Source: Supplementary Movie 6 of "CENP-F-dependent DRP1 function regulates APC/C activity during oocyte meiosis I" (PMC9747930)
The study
The authors change the amount of DRP1, a protein best known for mitochondrial fission, in mouse oocytes (from B6D2 F1 females) and follow progress through the first meiotic division, including the levels of cell cycle proteins.

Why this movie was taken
It is the DRP1 overexpression condition, to be compared with a control mRNA-injected oocyte in a separate movie. The oocyte was injected with Drp1 mRNA and with mRNA for eGFP-cyclin B1. Green is eGFP-cyclin B1, so brightness reports the amount and location of the tagged protein; there is no DNA, spindle or membrane marker. Single panel, live confocal imaging (40x objective) at 37 °C. The printed clock is hours:minutes after nuclear envelope breakdown and runs from 01:00 to 13:00; the frame interval is not stated (about 26 distinct frames). There is no scale bar in the frames. The exact time of Drp1 mRNA injection for this movie is not stated.

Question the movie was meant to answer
How does the eGFP-cyclin B1 signal behave over time in an oocyte given extra DRP1?

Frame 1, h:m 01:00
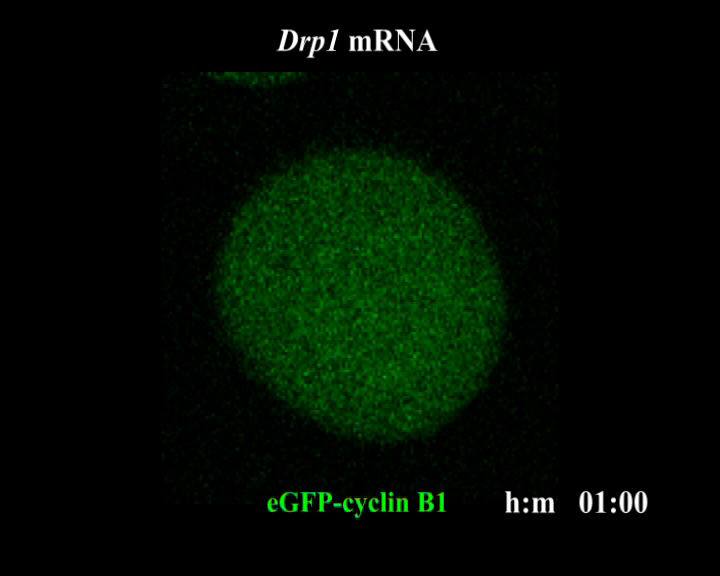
This is a mouse oocyte in the first meiotic division, one hour after its nuclear envelope broke down. Cyclin B1 bound to CDK1 drives entry into M phase, and in normal oocytes cyclin B1 keeps accumulating for hours as the spindle assembles and chromosomes attach. Once the spindle checkpoint is satisfied, APC/C-Cdc20 ubiquitinates cyclin B1 for proteasomal destruction; CDK1 activity falls, and with securin also degraded, homologues separate and a small polar body is extruded. The tagged cyclin therefore reports the balance between translation, here from injected mRNA, and APC/C-driven destruction. The experiment asks whether extra DRP1, which can fragment mitochondria and perhaps alter their distribution or ATP supply, shifts that balance.

At this point the oocyte already holds a modest pool of eGFP-cyclin B1, spread almost evenly through the cytoplasm. No nucleus-shaped region stands out as brighter or darker, which fits a nucleus already open to the cytoplasm, and the cell is a single rounded body with no labelled polar body in this plane. It is probably in early prometaphase, but without DNA or spindle markers that rests on the clock. One frame cannot show whether cyclin is rising or falling, and DRP1 itself is not visible.

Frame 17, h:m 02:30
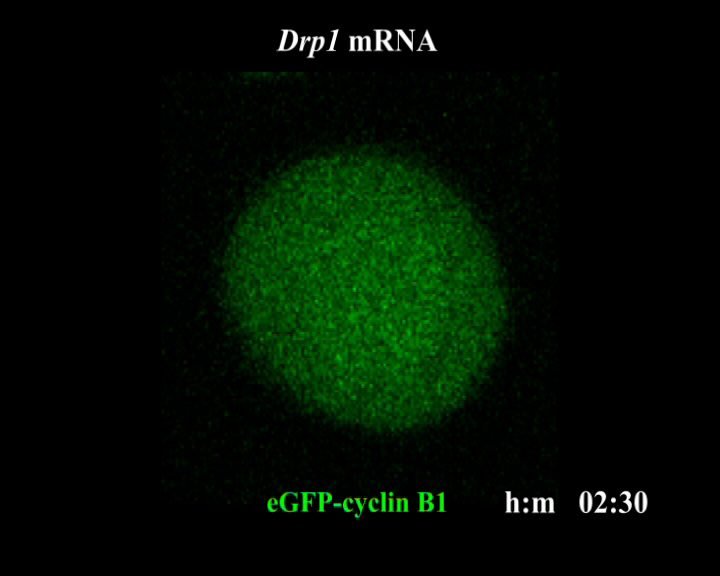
The oocyte is accumulating eGFP-cyclin B1, so synthesis from the injected mRNA is outpacing destruction. The cytoplasm brightens gradually and modestly between 1 h and 2.5 h, most clearly in the second half of the interval, with no drop along the way. Normal oocytes also build up cyclin B1 at this stage, because unattached kinetochores keep the spindle checkpoint on and hold APC/C-Cdc20 back. That is probably the case here too, though neither the checkpoint nor APC/C is visible, and continued eGFP maturation may add to the rise.

Extra DRP1 has therefore not blocked translation or set off early cyclin loss in this cell so far; whether the rate of rise is normal needs the control movie. The interior now looks slightly brighter than the periphery, but without a defined spindle-like shape, and a small shift in focal plane could produce this. The oocyte remains one rounded cell with no polar body, consistent with prometaphase I.

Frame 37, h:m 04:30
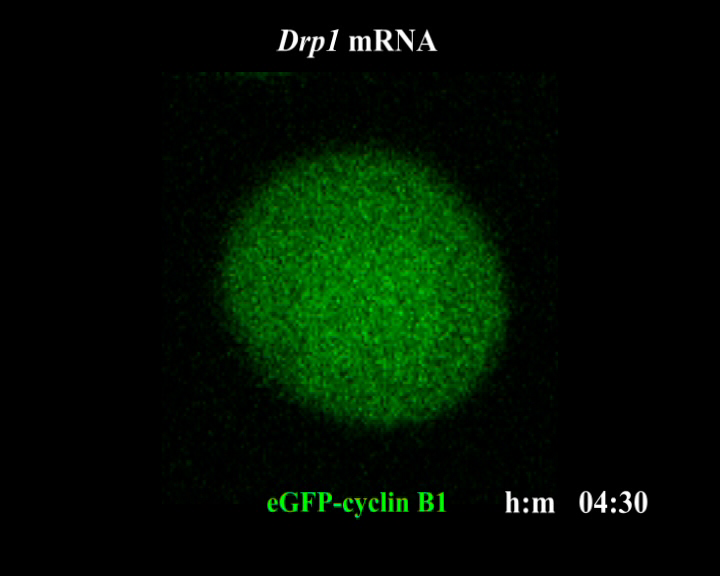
The oocyte is still accumulating eGFP-cyclin B1 at 4.5 h, so translation continues to outpace destruction. The cytoplasm brightens in small increments, with no sustained fall, and the gain over two hours is modest. This fits a spindle checkpoint that still largely restrains APC/C-Cdc20 while chromosomes attach. Some cyclin could nevertheless be turning over, since the signal reports only the net balance. The absence of a decline is not evidence of arrest: in normal mouse oocytes, marked cyclin B1 loss usually begins a few hours later.

The brighter interior persists, which makes the momentary focal shift suggested earlier less likely. It remains broad and has no spindle outline. Cyclin B1-CDK1 loosely enriched around an assembling spindle is possible, but the thinner, curved edge of a spherical cell would also look dimmer. The oocyte remains rounded and undivided, probably still in prometaphase I; extra DRP1 has not triggered premature cyclin loss.

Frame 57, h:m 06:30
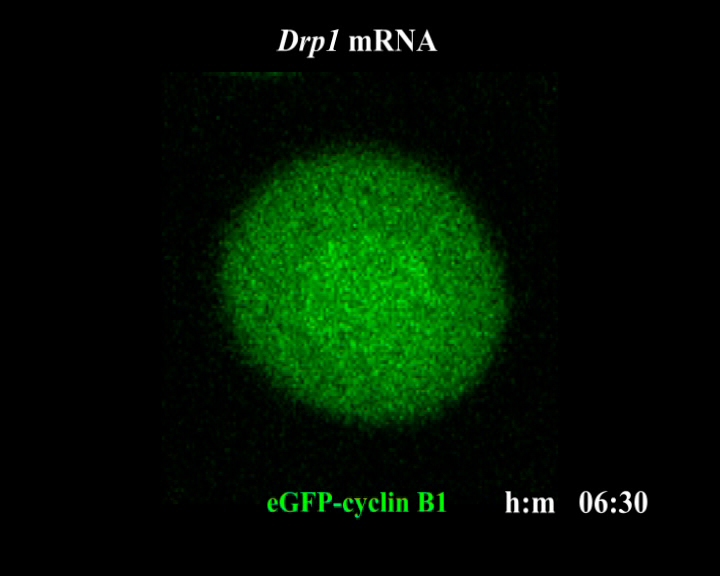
The oocyte is still adding eGFP-cyclin B1 at 6.5 h. The cytoplasm brightens in small steps, by about a fifth since 4.5 h, with no decline, so synthesis still exceeds APC/C-driven destruction and a CDK1-supporting cyclin pool probably persists. The paper's matched control oocyte, filmed separately, peaks at about 5.5 h and is already losing cyclin by 6.5 h. Another control from the same study is still accumulating at this time, so this interval alone does not establish a delay.

Cyclin is also becoming steadily more concentrated in a broad central zone. Because this zone fades well inside the cell margin, edge thinning alone now explains it less well. Both controls develop a central enrichment too, so extra DRP1 is not needed to produce it. Cyclin B1-CDK1 in and around a still-central meiotic spindle is a plausible cause; another is that organelles crowd the surrounding cytoplasm and leave less room there for soluble protein. Neither spindle nor mitochondria are labelled. No polar body is visible, so the oocyte has probably not reached anaphase I.

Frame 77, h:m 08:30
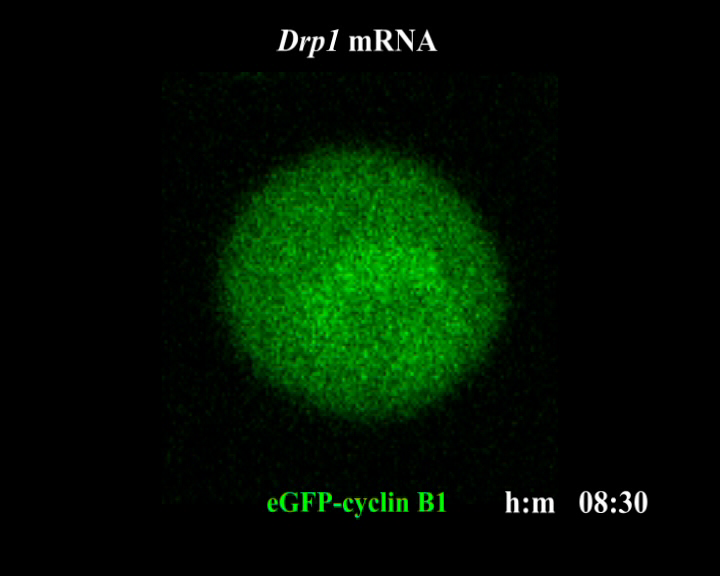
The oocyte passes from accumulating eGFP-cyclin B1 to losing it slowly. The signal peaks at about 7 h, then falls in every step to 8.5 h, by a little under a tenth and to a similar extent inside and outside the central zone. Destruction may therefore have begun to outrun synthesis: APC/C-Cdc20 could be weakly active against continuing translation, although slowing translation with bleaching, or a slow change of focus, could look similar. The fall is shallow. The matched control loses roughly half of its cytoplasmic signal between 5.5 and 8.5 h, but another control in the study only reaches its peak at about 8 to 8.5 h, so control timing varies. Compared with the matched control, APC/C activation looks delayed or weak, with a persisting checkpoint as one possible reason.

The cyclin-rich central zone persists and becomes more uneven, forming a broad, irregular, slightly curved band. Spindle association remains possible, but its breadth and lack of a spindle outline fit at least as well with soluble cyclin excluded from organelle-crowded cytoplasm. No polar body is visible, so the oocyte has probably not completed meiosis I.

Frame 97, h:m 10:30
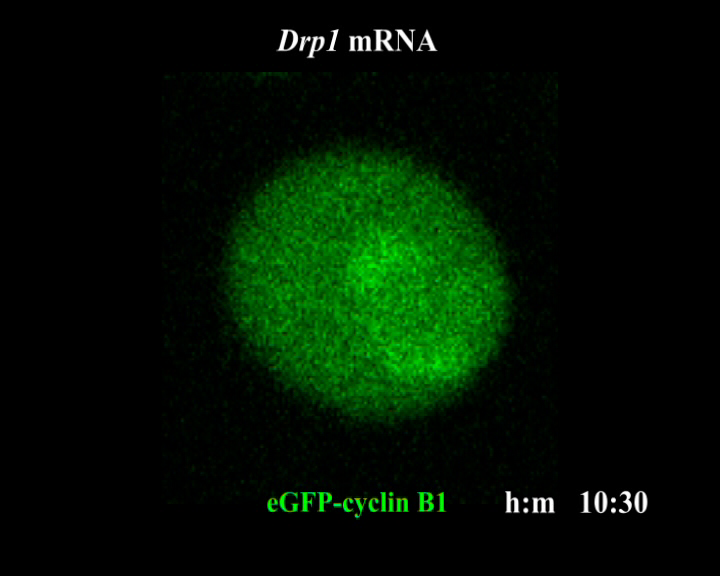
The oocyte is keeping most of its eGFP-cyclin B1 but rearranging it. The surrounding cytoplasm dims by a few per cent until about 9.5 h and then holds steady, so the slow net loss has stopped without a steep fall. At the same clock times the study's two control oocytes differ sharply: the matched one has already lost its cyclin and shows a polar body in plane by 10.5 h, and the other is in steep decline. With no polar body visible here, delayed or weak APC/C activation is now better supported, although one cell per condition cannot prove that DRP1 causes it.

The cyclin-rich band becomes a curved arc by about 9 to 9.5 h, and its two ends brighten into patches by 10 h, one near the cell centre and one closer to the cortex, a little over a third of a cell diameter apart by 10.5 h. Cytoplasm between them is dimmer but still well above the rest of the cell. Two spindle poles would give two patches, but the later-dividing control shows a similar arc around a dimmer core, so the patches may be the thicker parts of a shell around the spindle region or an organelle mass. No marker identifies the core.

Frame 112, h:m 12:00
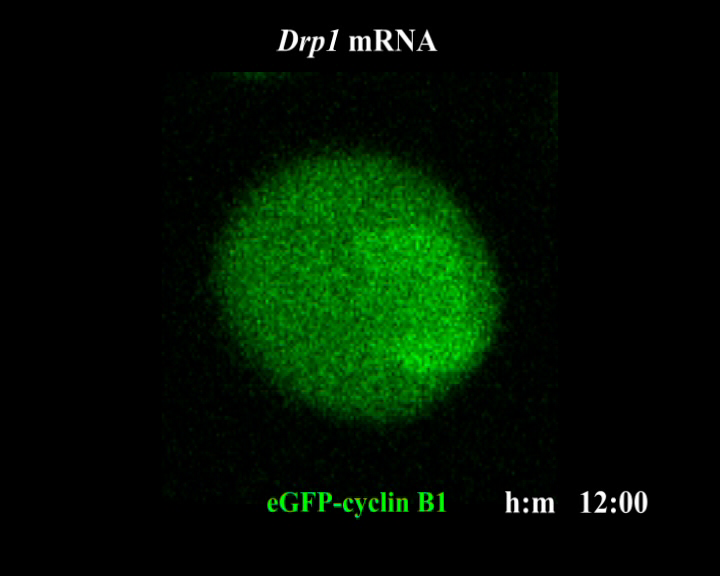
The oocyte still holds its eGFP-cyclin B1 at 12 h. The surrounding cytoplasm stays level from 10.5 h and the whole-cell signal creeps up slightly, so APC/C-Cdc20 is not producing net destruction. By this time both control oocytes in the study have passed through a deep cyclin minimum and are rebuilding their signal. This cell shows no polar body in this plane, so it is probably held before anaphase I with CDK1 still active. A persisting spindle checkpoint or weak APC/C activity would look the same.

The cyclin-rich region has meanwhile shifted toward one side of the cortex. The inner patch moves away from the cell centre between 11 and 12 h, the cortical patch strengthens, and by 12 h a broad crescent joins them. Their spacing barely changes, but their axis now runs more along the cortex than toward it. That argues against two poles, since a migrated meiosis I spindle normally points at the cortex, although the oocyte may have rolled. In normal oocytes mitochondria gather behind the migrating spindle and leave its front (PMC6959240), so soluble cyclin filling organelle-poor cytoplasm on the cortical side is a plausible alternative; neither structure is labelled.

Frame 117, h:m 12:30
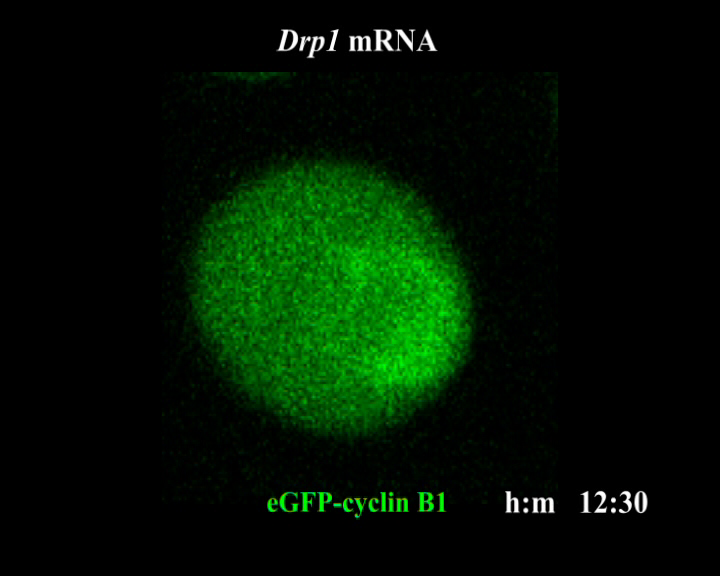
The oocyte still retains its eGFP-cyclin B1 at 12.5 h: the surrounding cytoplasm keeps about the same signal as at 12 h, so synthesis still offsets whatever APC/C-Cdc20 destroys. The cell remains undivided, with no polar body in this plane. That prolongs the probable hold before anaphase I without revealing its cause, since a persisting checkpoint and weak APC/C activity would look the same here.

The cyclin-rich crescent now lies closer along the cortex, and a fainter spot remains deeper in the cytoplasm where the inner patch had been joined to it. The whole oocyte also drifts by roughly a tenth of its diameter, so a slight roll or change of plane could account for part of this. A broad, cortex-hugging crescent further weakens the two-pole reading. It fits either soluble cyclin in organelle-poor cytoplasm or a cyclin-rich layer around a cortical spindle; one control oocyte in the study also shows a lopsided arc and crescent around the time it loses cyclin, so the shape alone does not mark a DRP1 effect.

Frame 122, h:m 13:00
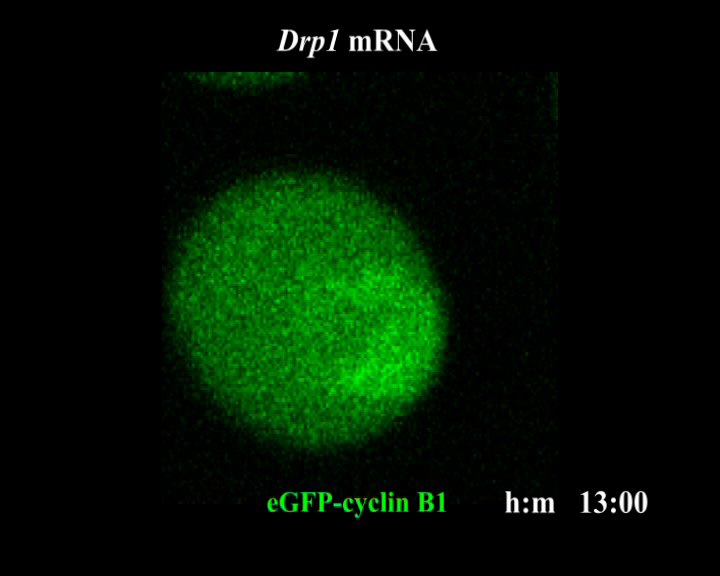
The oocyte ends the recording with most of its eGFP-cyclin B1 intact at 13 h, and the surrounding cytoplasm is about as bright as at 12.5 h. Across the movie, cyclin rose until about 7 h, sagged by about a tenth across the cell by 9 h, held, then crept back up to nearly its peak. That shallow dip could reflect weak APC/C activity later matched by translation. It never became the steep fall seen in the study's two control oocytes. With no polar body in this plane, the cell probably remains before anaphase I with CDK1 active. A persisting spindle checkpoint, perhaps from poorly attached chromosomes, could explain this, as could weak APC/C activity. Extra cyclin from the injected mRNA can itself delay exit (PMC6416240); the controls carry this reporter too, but their dose may differ.

The cyclin-rich crescent stays on the same side of the cortex as the whole oocyte drifts again. Its strongest part keeps its place in the cell, while the inner patch now lies nearer the cortex, next to the crescent. That favours some internal rearrangement, whether of the spindle region or of organelles, though a change of plane could contribute.

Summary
A mouse oocyte stays in meiosis I while cyclin B1 keeps CDK1 active. It normally leaves when the satisfied spindle checkpoint releases APC/C-Cdc20, which destroys cyclin B1 and securin, so homologues separate and a polar body forms. In this DRP1-overexpressing oocyte, eGFP-cyclin B1 was modest and nearly even at 1 h, rose to a little under twice that level by about 7 h, sagged by about a tenth by 9 h, held, and crept back to nearly its peak by 13 h. Translation therefore matched or exceeded destruction for most of the movie, with a shallow net loss from 7 to about 9.5 h. No polar body appeared in this plane, so the cell probably remained before anaphase I, held by a persisting checkpoint or weak APC/C activity; the movie cannot separate these.

Cyclin also became unevenly distributed. A broad central enrichment was visible by 4.5 h, became an irregular band by 8.5 h, an arc by about 9 to 9.5 h and two patches by 10 h, and lay as a crescent along one side of the cortex from 12 h to 13 h. Its cause is unknown. Control oocytes also form a central enrichment, and one forms an arc around a dimmer core, so uneven cyclin is not specific to extra DRP1.

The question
With extra DRP1, eGFP-cyclin B1 accumulates and is then largely retained. The frames at 1, 4.5 and 7 h show the rise, those at 8.5 and 9 h the shallow dip, and those at 12 and 13 h the retention alongside a brighter crescent. The matched control peaks at about 5.5 h, loses roughly half of its cytoplasmic signal by 8 to 8.5 h, shows a polar body in plane by 10.5 h and then rebuilds cyclin. A second control peaks near 8 to 8.5 h and reaches its minimum at about 11 h. Control timing thus varies by hours, but both show a steep fall that this cell lacks. The study's securin movies point the same way: the signal falls by more than half in the control by about 9 h, but by only about a quarter in the DRP1 oocyte by 10.25 h. Together these suggest that extra DRP1 delays or weakens APC/C-driven destruction, but they are single cells. Injected cyclin can itself delay exit (PMC6416240), and doses may differ between cells. Bleaching, eGFP maturation, display scaling and focal drift also limit precise comparison of rates.

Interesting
1. The cyclin-rich zone moves from the cell centre to one side of the cortex. This could be cyclin B1-CDK1 in or around a migrating spindle, or soluble cyclin filling organelle-poor cytoplasm; in normal oocytes mitochondria gather behind the migrating spindle and leave its front (PMC6959240). I am confident of the enrichment and fairly confident of the shift, but unsure of the cause. Co-imaging DNA, microtubules, mitochondria and an inert fluorescent protein would help: exclusion predicts that the inert protein shows the same pattern.

2. The shallow dip and recovery after 7 h could be weak APC/C activity balanced by translation, or mostly stable cyclin with small changes in synthesis, bleaching or focus. I am confident that no steep fall occurs, not of the mechanism. Blocking translation with cycloheximide, with and without a proteasome inhibitor, would measure turnover; an MPS1 inhibitor would test whether the checkpoint sustains it.

3. If that zone marks the spindle region, the spindle reached the cortex without a visible polar body, suggesting that migration can proceed while anaphase is held. This is speculative. Three-dimensional imaging of spindle and chromosomes, extended beyond 13 h, would test it and distinguish delay from lasting arrest.

